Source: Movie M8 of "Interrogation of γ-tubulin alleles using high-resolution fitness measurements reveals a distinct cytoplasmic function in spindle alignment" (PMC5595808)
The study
The authors compare budding yeast (Saccharomyces cerevisiae) carrying different point mutations in γ-tubulin, the protein that nucleates microtubules. They use genetic interaction screens and live imaging of the mitotic spindle. Y362E replaces a tyrosine that is phosphorylated in cells with a negatively charged residue, to mimic phosphorylation.

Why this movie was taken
It belongs to a set of single-cell examples of pre-anaphase spindles, wild-type (M2–M5) and γtub-Y362E (M6–M9). By its number this is a γtub-Y362E cell; the file's own caption gives no genotype, and which spindle-length class it represents is not stated. The fluorescent spots are spindle pole bodies (Spc42-Cerulean), one at each spindle end. The green and red circles are presumably the tracked poles, and the magenta line presumably the bud neck, drawn by hand from brightfield; neither is labelled. Spinning-disk confocal Z-stacks, one every 10 s; printed clock 10 to 610 s. Single panel, no scale bar.

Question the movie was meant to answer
How are the two spindle poles positioned and oriented relative to the bud neck over ten minutes in this mutant?

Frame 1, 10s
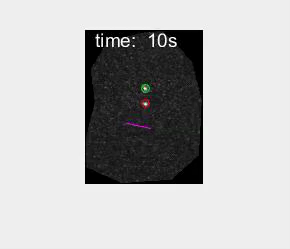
This budding yeast cell must thread its short bipolar spindle to a bud neck chosen before mitosis, so that anaphase delivers one genome to each side. Spc42-Cerulean marks the two spindle pole bodies, the plaques embedded in the nuclear envelope where γ-tubulin complexes nucleate microtubules. Nuclear microtubules hold the poles apart and capture kinetochores; cytoplasmic microtubules reach the cortex. In wild-type yeast, Kar9 with actin-based myosin transport guides cytoplasmic microtubules toward the bud, and dynein pulls the spindle into the neck, normally with the old pole leading. Y362E places a negative charge in γ-tubulin where phosphorylation occurs, so the experiment asks whether this changes how the poles are held and turned relative to the neck.

The cell already has a bipolar spindle: two separated poles lie on the same side of the presumed neck line, probably in the mother. Their separation is shorter than the drawn neck is wide, fitting a pre-anaphase spindle, though tilt in depth could shorten it in projection. The spindle axis is nearly perpendicular to the neck, so it is roughly aligned for division, but the nearer pole still sits about one and a half spindle lengths away. Microtubules are unlabelled, so forces must be inferred from pole movement.

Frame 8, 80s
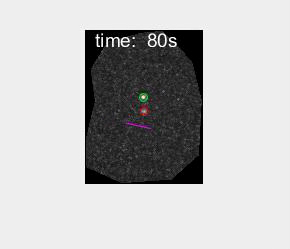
The whole spindle is being carried toward the bud neck while staying short, as expected for positioning before anaphase rather than spindle elongation. Both Spc42-marked poles advance by about half a spindle length, leaving the leading pole roughly one spindle length from the presumed neck. The largest step comes in the first 10 s, followed by slower, uneven progress. Pole separation only fluctuates by about a tenth, which small changes in tilt could explain.

Cytoplasmic microtubules probably transmit this pull to the nucleus, either guided along actin by Kar9 and myosin or drawn by cortical dynein; pole tracks alone cannot separate these, and drift of the cell past the fixed neck line could contribute.

Orientation does not improve along with position. The axis rocks, coming closest to perpendicular to the neck around 30 s and then swinging the other way, to about 20° off by 70 s. The same pole keeps the lead, suggesting an uneven pull on a consistently oriented spindle.

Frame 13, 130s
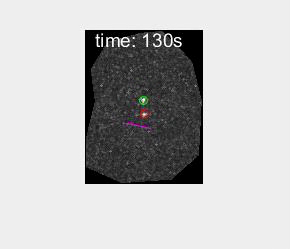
The spindle continues to creep toward the bud neck without net elongation, so this is still pre-anaphase positioning. Over 50 s the leading pole gains about a fifth of a spindle length, and it now sits slightly less than one spindle length from the presumed neck.

The two Spc42-marked poles do not advance together. At 90 s the rear pole steps forward while the leading pole slips slightly back, shortening the projected spindle by about a quarter. The leading pole then moves steadily neckward, restoring the original separation by 120 s while the rear pole barely moves. The spindle may have briefly shortened as inward and outward forces shifted, but tilting in depth could give the same dip. The leading pole's dimness at 90 s does not decide between them, because it is just as dim at 120 s with the separation restored.

The axis improves to within about 10° of perpendicular at 110 s, then returns to nearly 20° off. Whatever cytoplasmic microtubule forces act here are probably moving the spindle neckward without yet holding its angle.

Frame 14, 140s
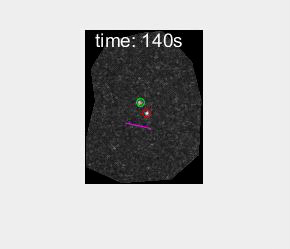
The spindle pivots almost in place, losing alignment while making little progress toward the bud neck. In 10 s its axis turns by about 25°, leaving it roughly 45° from perpendicular to the neck, well beyond the 20° or so reached earlier. The Spc42-marked poles swing to opposite sides. The rear pole also comes closer to the neck, and the leading pole slips back slightly. Pole separation stays nearly constant and the midpoint barely shifts, so this is rotation rather than elongation, and drift of the whole cell cannot explain it.

The turn needs a torque, probably from cytoplasmic microtubules pulling or pushing one or both poles sideways against the cortex, with the opposite pole following because the spindle is stiff. Dynein sliding, Kar9-guided movement and microtubule pushing all remain possible. The same pole still leads, so polarity is kept although the angle is not. One step cannot show whether the tilt will persist, or tie it to Y362E.

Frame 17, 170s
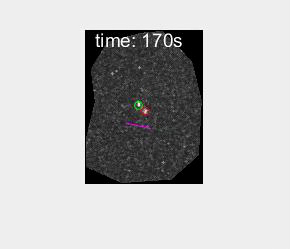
The spindle's oblique angle persists and then worsens, so the pivot at 140 s was more than a momentary wobble. Through 160 s the two Spc42-marked poles hold about 45° from perpendicular to the neck at nearly constant separation, while the spindle creeps slightly neckward. Over the next 10 s the axis turns to about 60° off, and projected pole separation falls by more than a quarter. The rear pole moves neckward while the leading pole retreats, leaving the midpoint almost unmoved.

This resembles the dip at 90 s and again coincides with a weaker, more diffuse leading pole. Since the spindle is already turning, it has probably also tilted in depth, which would shorten it in projection. Real shortening, with inward forces between the poles briefly winning, remains possible, and the blurred pole adds tracking error. Cytoplasmic microtubule forces are probably keeping the spindle near the neck without restoring its alignment.

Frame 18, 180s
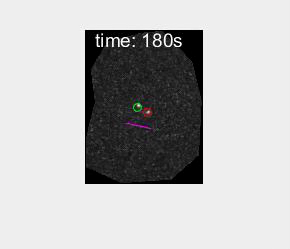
The spindle turns further out of alignment while making no clear progress toward the bud neck. Its axis now lies about 65–75° from perpendicular to the presumed neck, closer to parallel with it than aligned for division. The leading pole swings sideways, almost parallel to the neck, by about a fifth of a spindle length, while the rear Spc42 spot barely moves. The rear circle sits neckward of its spot, so the tracked positions probably overstate that pole's approach and the turn.

Projected pole separation regains roughly half of its loss at 170 s, and the leading pole looks more compact. This rapid rebound favours a temporary tilt in depth over lasting collapse, though brief shortening and regrowth remains possible. Sideways force on the leading pole, probably through its cytoplasmic microtubules, would explain a pivot about the rear pole. The leading pole keeps only a slim advantage, so spindle polarity is now weakly expressed.

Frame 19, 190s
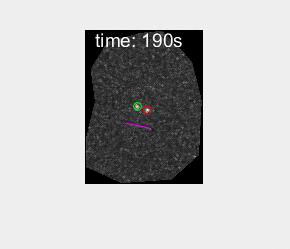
The spindle has nearly lost its mother-to-bud orientation, with its axis now only about 5–10° from parallel to the presumed neck. The leading Spc42-marked pole retreats from the neck by roughly a seventh of the projected spindle length. The rear pole shifts mostly sideways and slightly neckward, so the two lie at almost equal distances from the neck. Both spots now sit well within their circles, so the sideways axis is real and not just tracking error.

Pole separation and the midpoint's distance from the neck barely change. The spindle has therefore turned without collapsing or withdrawing, and the leading pole's earlier approach has been undone largely by rotation. Reduced neckward pull on that pole, or competing pulls on both, would fit this. In other yeast work, cytoplasmic microtubules from both poles contacting the bud can cause misorientation, but they are unlabelled here. Anaphase elongation along this axis would not pass directly through the neck without realignment.

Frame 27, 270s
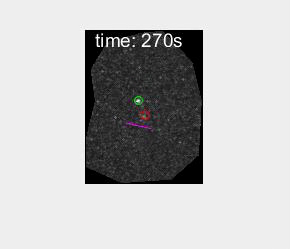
The spindle recovers its mother-to-bud orientation, so the sideways position at 190 s was reversible. The pole that led before turns back toward the bud, while the rear pole retreats by a similar amount. The midpoint therefore stays about equally far from the presumed neck, indicating rotation with little net transport. Realignment is uneven: the leading pole regains its lead by 200 s, the axis then hangs 60–70° from perpendicular through 230 s, swings to about 35° within the next 10 s as the leading pole jumps neckward by about a quarter of a spindle length, and then holds at 30–35°. I time this by the Spc42 spots, because the circles now run about one frame ahead of them.

Projected separation grows by about half from 190 s and stays there from 240 s, probably exceeding its value before the 170 s dip. Loss of depth tilt could explain some of this, with real lengthening from nuclear microtubule sliding or growth possible. The spindle remains shorter than the neck and has plateaued, which argues against anaphase. A sudden neckward pull on the leading pole's cytoplasmic microtubules, perhaps with opposing pull on the rear pole, would fit the abrupt step. The leading pole is faint at 270 s, making its final position less certain.

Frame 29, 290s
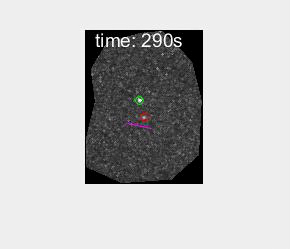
The spindle keeps its recovered mother-to-bud polarity and aligns a little further, mainly because the leading pole moves while the rear one stays put. The Spc42-marked leading pole advances about a tenth of a spindle length and now lies roughly half a spindle length from the presumed neck. The axis still sits near 40° from perpendicular to the neck at 280 s, then closes to about 30° by 290 s. The leading pole is distinct again at 280 s, which supports the realignment that its faintness left uncertain at 270 s.

Projected pole separation grows by about a tenth, no more than in earlier fluctuations. Slight lengthening by sliding or growth of nuclear microtubules could cause this, as could less tilt in depth. The spindle is still shorter than the neck is wide, so anaphase is not evident. Cytoplasmic microtubules probably pull on the leading pole while the rear pole is held or counterpulled, but one modest step cannot establish that.

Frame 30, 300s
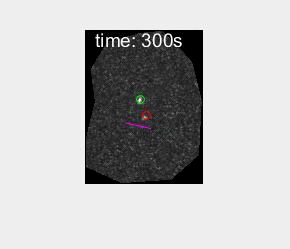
The spindle pauses with its recovered mother-to-bud orientation, neither entering the bud neck nor slipping back toward the sideways position it held at 190 s. The axis stays about 30° from perpendicular to the presumed neck, pole separation is essentially unchanged, and the leading pole remains roughly half a spindle length away. Its circle suggests a retreat of about a tenth of a spindle length, but the Spc42 spot sits at the circle's neckward edge and has moved much less, so a real withdrawal is doubtful.

This hold at nearly constant separation weakens the idea that the small gain at 290 s began sustained elongation, and fits a pre-anaphase spindle. Forces from cytoplasmic microtubules at the two poles are probably near balance, but over one 10 s step a lull in force would look the same.

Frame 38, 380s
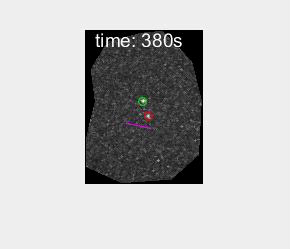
The spindle stays parked short of the bud neck, extending the pause seen at 300 s to well over a minute without entry or elongation. The leading Spc42-marked pole first slips back, from about half a spindle length at 300 s to roughly 0.7 by 320 s, then hovers between half and two-thirds of a length away. Pole separation ends about a tenth shorter than at 300 s, within earlier fluctuations, which argues further against anaphase having begun around 290 s.

The axis rocks widely while position holds. It opens to about 40° off perpendicular at 320 s, closes to 20° by 340–350 s, passes within 10° of perpendicular at 360 s as the rear pole swings across, then returns to nearly 30° by 370–380 s. The 360 s alignment rests on both spots; the track draws it one frame early.

Both poles also end shifted sideways, parallel to the neck, by about a sixth of its width, carrying the leading pole away from the neck's centre. Shifting cytoplasmic microtubule contacts with the cortex could do this, as could cell drift. Polarity is stable, so opposing forces are probably near balance along the mother-bud axis, holding the spindle close to the neck without fixing its angle.

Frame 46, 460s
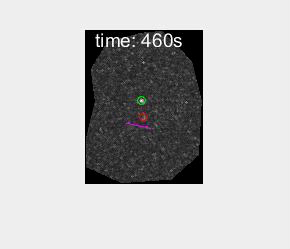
The spindle first turns further out of line, then swings back toward alignment and recentres on the neck, breaking its parked state. The axis opens from nearly 30° off perpendicular at 380 s to between 45° and 50° at 400 s, mainly because the rear pole swings sideways, and is still about 40° off at 410 s. Within the next 10 s it closes to about 20°. The leading Spc42-marked pole jumps neckward and sideways toward the neck's centre, to about a third of a spindle length away, while the rear pole swings back.

Projected separation rises by about a quarter between 410 and 420 s, drops by nearly 40% at 430 s as the leading pole recoils, then recovers by 440 s as that pole advances again. The rear pole's distance from the neck hardly changes, so the recoil is almost all the leading pole's. An intermittent pull on its cytoplasmic microtubules would fit the jump, recoil and return; elastic shortening or depth tilt could explain the dip. From 440 s the axis stays about 15–20° off and the leading pole settles near half a spindle length away, although it is faint at 460 s. No sustained anaphase elongation follows.

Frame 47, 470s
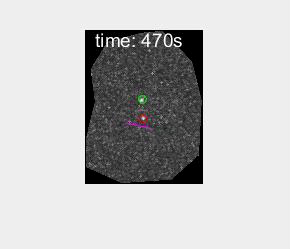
The spindle keeps its alignment and separation, with its leading pole creeping slightly closer to the neck. The Spc42 spots place the leading pole just over 0.4 spindle lengths from the presumed neck and the axis about 15° off perpendicular. Their separation is at most about 5% greater than at 460 s, within the error left by the faint leading pole in that frame. The rear pole scarcely moves.

The circles suggest a larger outward step, with separation up by nearly a fifth, but the spots have not made that move at 470 s, so elongation cannot be claimed from this frame. The leading pole is now bright and compact, which makes its position firmer than at 460 s and could reflect less tilt in depth. Cytoplasmic microtubules probably still hold this pole toward the neck, while nuclear forces along the spindle stay near balance, which fits a pre-anaphase spindle that remains shorter than the neck is wide.

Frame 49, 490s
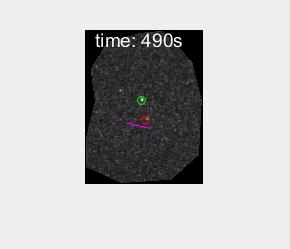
The spindle is slightly longer in projection but loses part of its recent alignment, because the leading pole swings sideways. By 490 s the Spc42-marked leading pole has shifted parallel to the neck by about a seventh of the neck's width, toward one edge, partly undoing the recentring seen by 460 s. It gains no ground toward the bud, staying about 0.4 spindle lengths from the presumed neck. The rear pole scarcely moves, so the axis opens from about 15° to 25° off perpendicular. The leading pole is not distinct at 480 s, so the swing is seen only at 490 s, where its dim spot supports it.

Separation between the spots is about a tenth greater than at 470 s. Nuclear microtubule sliding or growth could give this gain, as could less depth tilt, and the sideways shift of one pole contributes; it is too small and slow to show anaphase. A pivot about the rear pole fits a sideways force on the leading pole, probably through shifting cytoplasmic microtubule contacts.

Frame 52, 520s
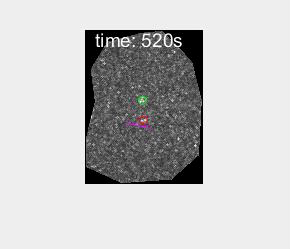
The spindle turns back toward alignment and keeps its length, so much of the sideways swing seen by 490 s is undone within 30 s. The axis closes in small steps, from about 25° off perpendicular to the neck to 20° at 500 s and between 15° and 20° by 520 s. The leading Spc42-marked pole does most of the work, sliding back toward the neck's centre by about a tenth of its width and closing to about 0.3 spindle lengths from it. The rear pole hardly moves. The leading spot is not distinct at 510 s, but at 520 s it is visible again and supports the turn.

A gradual pivot about the rear pole suggests that cytoplasmic microtubules of the leading pole are again pulled toward the neck or bud, though microtubule pushing is possible. Pole separation stays within about 5%, so this remains pre-anaphase positioning. The rear pole looks weaker against the background at 520 s, probably from focus or display rescaling rather than Spc42 loss.

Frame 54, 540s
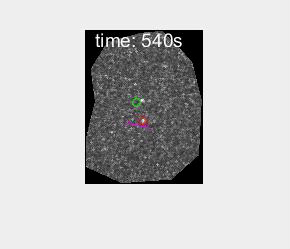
The spindle improves its alignment slightly and stays poised at the bud neck, with its leading pole about a quarter of a spindle length from the presumed neck, as close as it has yet come. That Spc42 spot is bright and compact and has advanced only slightly since 520 s, so this is slow creep rather than a new pull.

The tracks suggest that the rear pole swings sideways by nearly a third of a spindle length at 540 s, opening the axis to almost 30° off perpendicular. The rear Spc42 spot does not support this: it lies outside the circle, almost where it was at 520 s, and the spots themselves keep the axis within about 15°.

Pole separation is unchanged within about 5%, so anaphase elongation is still not evident. Cytoplasmic microtubules are probably holding the leading pole near the neck, with nuclear forces balanced along the spindle, but neither is visible here.

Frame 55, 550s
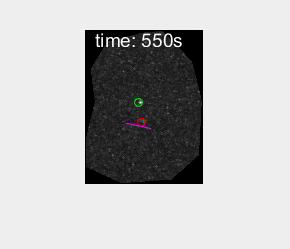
The spindle stays poised at the bud neck with its alignment nearly unchanged, and neither enters the neck nor elongates. The leading pole remains roughly a quarter of a spindle length from the presumed neck, although its Spc42 spot is now faint and its position less certain.

The rear pole makes the only clear shift, moving neckward by about a tenth of a spindle length and slightly sideways, which leaves the axis between 15° and 20° off perpendicular.

Pole separation falls by only about 5%, which slight depth tilt could explain. A weak neckward force on the whole spindle, or a brief shortening that draws the rear pole in, would fit, with outward and inward nuclear forces otherwise probably balanced.

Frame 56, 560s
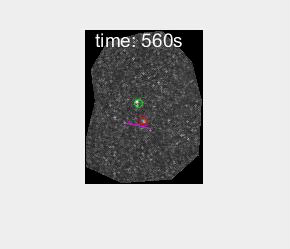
The spindle loses some alignment while staying poised at the bud neck, because its rear pole swings sideways, away from the side of the leading pole. The rear Spc42 spot shifts by nearly a fifth of a spindle length, opening the axis from just under 20° to about 30° off perpendicular to the presumed neck. The leading pole, distinct again, barely moves and remains less than a quarter of a spindle length away. The track drew this swing at 540 s, about two frames ahead of the spots, so it is timed here.

Separation between the spots changes by only about 5%, so this is a pivot about the leading pole, the reverse of most recent turns, and not anaphase elongation. Cytoplasmic microtubules probably push or pull the rear pole sideways while the leading pole is held near the neck. The tilt remains far smaller than at 190 s, and mother-to-bud polarity is kept.

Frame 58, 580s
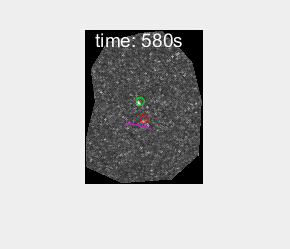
The spindle makes its closest approach to the bud neck at 570 s, then begins to slip back, still without entering the neck or elongating. At 570 s the leading Spc42-marked pole comes to about a sixth of a spindle length from the presumed neck, shifting slightly toward the neck's centre, while the rear pole moves partway back from its swing at 560 s. Together they close the axis from about 30° to 20° off perpendicular. By 580 s the leading pole is again about a quarter of a spindle length away and the axis is about 25° off, but that spot is faint, so the slip is less certain than the approach.

The rear pole hardly changes its distance from the neck, and projected separation ends 5–10% shorter, within earlier fluctuations. The retreat of both poles drawn by the circles at 570–580 s is not matched by the spots.

This fits a pre-anaphase spindle whose leading pole is briefly drawn closer, probably by its cytoplasmic microtubules, before opposing forces restore the earlier balance.

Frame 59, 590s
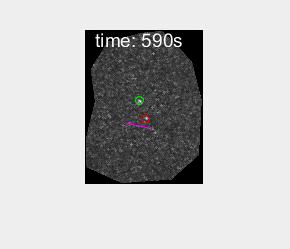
The spindle backs away from the bud neck without shortening, ending the close poise it had held since about 540 s. Both Spc42 spots retreat in this one 10 s step, the rear pole by roughly a tenth of a spindle length and the leading pole by about a fifth, leaving the leading pole about 0.45 spindle lengths from the presumed neck. Both spots are distinct, so this withdrawal is firm.

The leading pole also shifts sideways by about a tenth of the neck's width, so the axis opens from about 25° to slightly over 30° off perpendicular. Cell drift past the fixed line could explain shared retreat, but not this turn. Neckward pull through cytoplasmic microtubules has probably weakened, or opposing forces have briefly won. Pole separation changes by only about 5%, so the spindle still shows no anaphase elongation, and mother-to-bud polarity is kept.

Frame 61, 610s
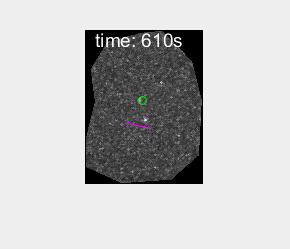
The spindle ends the ten minutes still held just short of the bud neck, with the withdrawal at 590 s halted and only partly regained. At 610 s the leading pole lies about a third of a spindle length from the neck, having regained less than a tenth. The spindle axis closes from just over 30° to about 25° off perpendicular at 600 s, when the leading spot is faint, and is 25–30° off at 610 s, when the rear pole is diffuse.

The track at 600 s places the leading pole farther back and sideways, opening the axis to nearly 50°, but no Spc42 spot lies there at 600 or 610 s, so no such swing is seen in this movie. At 610 s the leading spot is bright but uncircled.

Over the movie, the spindle approached the neck, turned sideways, recovered and hovered without sustained elongation. Probably, competing cytoplasmic microtubule forces moved it while nuclear forces kept its length nearly balanced. One cell without its wild-type comparison cannot tie this wandering to Y362E.

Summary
A budding yeast spindle must be brought to a fixed neck and turned through it before anaphase. Nuclear microtubules separate the poles, while cytoplasmic microtubules probably move them. Only the Spc42-marked poles are visible here.

By 80 s the whole spindle had moved neckward, bringing the leading pole from about 1.5 to one spindle length away. At 140 s it began pivoting, and by 190 s it lay nearly parallel to the neck. It hung 60–70° off perpendicular until 230 s, then regained mother-to-bud orientation in one 10 s step. It hovered near the neck while its axis kept rocking, from about 40° off at 320 s to within 10° at 360 s and to 45–50° at 400 s. A jump, recoil and return of the leading pole at 410–440 s left it better aligned, mostly 15–25° off through 550 s. The leading pole came closest at 570 s, about a sixth of a spindle length away, retreated at 590 s and ended near a third.

Projected separation is about a quarter greater at 540–610 s than at 10 s. It stays shorter than the neck, without the rapid elongation expected of anaphase.

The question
Partly answered. In this cell, both poles stay on one side of the presumed neck throughout, probably in the mother, and the same tracked pole leads except for near-equality at 190 s. Position is regulated loosely but remains close after the early approach (10 s versus 180 s). Orientation varies much more, from nearly perpendicular to almost parallel and back (30, 190, 360, 400 and 540 s). The final pose, 25–30° off perpendicular, is less certain because the rear spot is diffuse at 610 s.

The circles run about one frame ahead of the spots from roughly 210 s and two frames ahead from about 530 s, so events are timed here by the spots. Depth is projected away, and the neck line is fixed. This is one cell, with its genotype inferred from numbering. A wild-type example from the same set (M2), with a shorter spindle, also swings widely and even changes which pole is nearer the neck, so wandering alone does not show what Y362E changes.

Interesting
First, transport and rotation separate. After about 180 s the spindle midpoint stays at a similar distance from the neck while the axis turns widely. One mechanism may hold position while competing pulls set angle. I am fairly confident of the pattern, not of the cause. Imaging labelled cytoplasmic microtubules, with *kar9Δ* and *dyn1Δ* comparisons, would test it.

Second, the spindle lengthens slowly and asymmetrically. Between 380 and 540 s the rear pole ends at almost the same neck distance while the leading pole advances. This could reflect nuclear microtubule sliding with a restrained rear pole, or reduced depth tilt. Confidence is moderate; three-dimensional pole distances, a securin reporter and *cin8Δ* cells would help.

Third, the leading pole recovers its lead after 190 s, suggesting persistent pole asymmetry, although chance could do this once. Confidence is low. Slow-maturing Spc42-RFP would identify the old pole, and Kar9-GFP imaged across many wild-type and Y362E cells would test whether asymmetry predicts recovery.

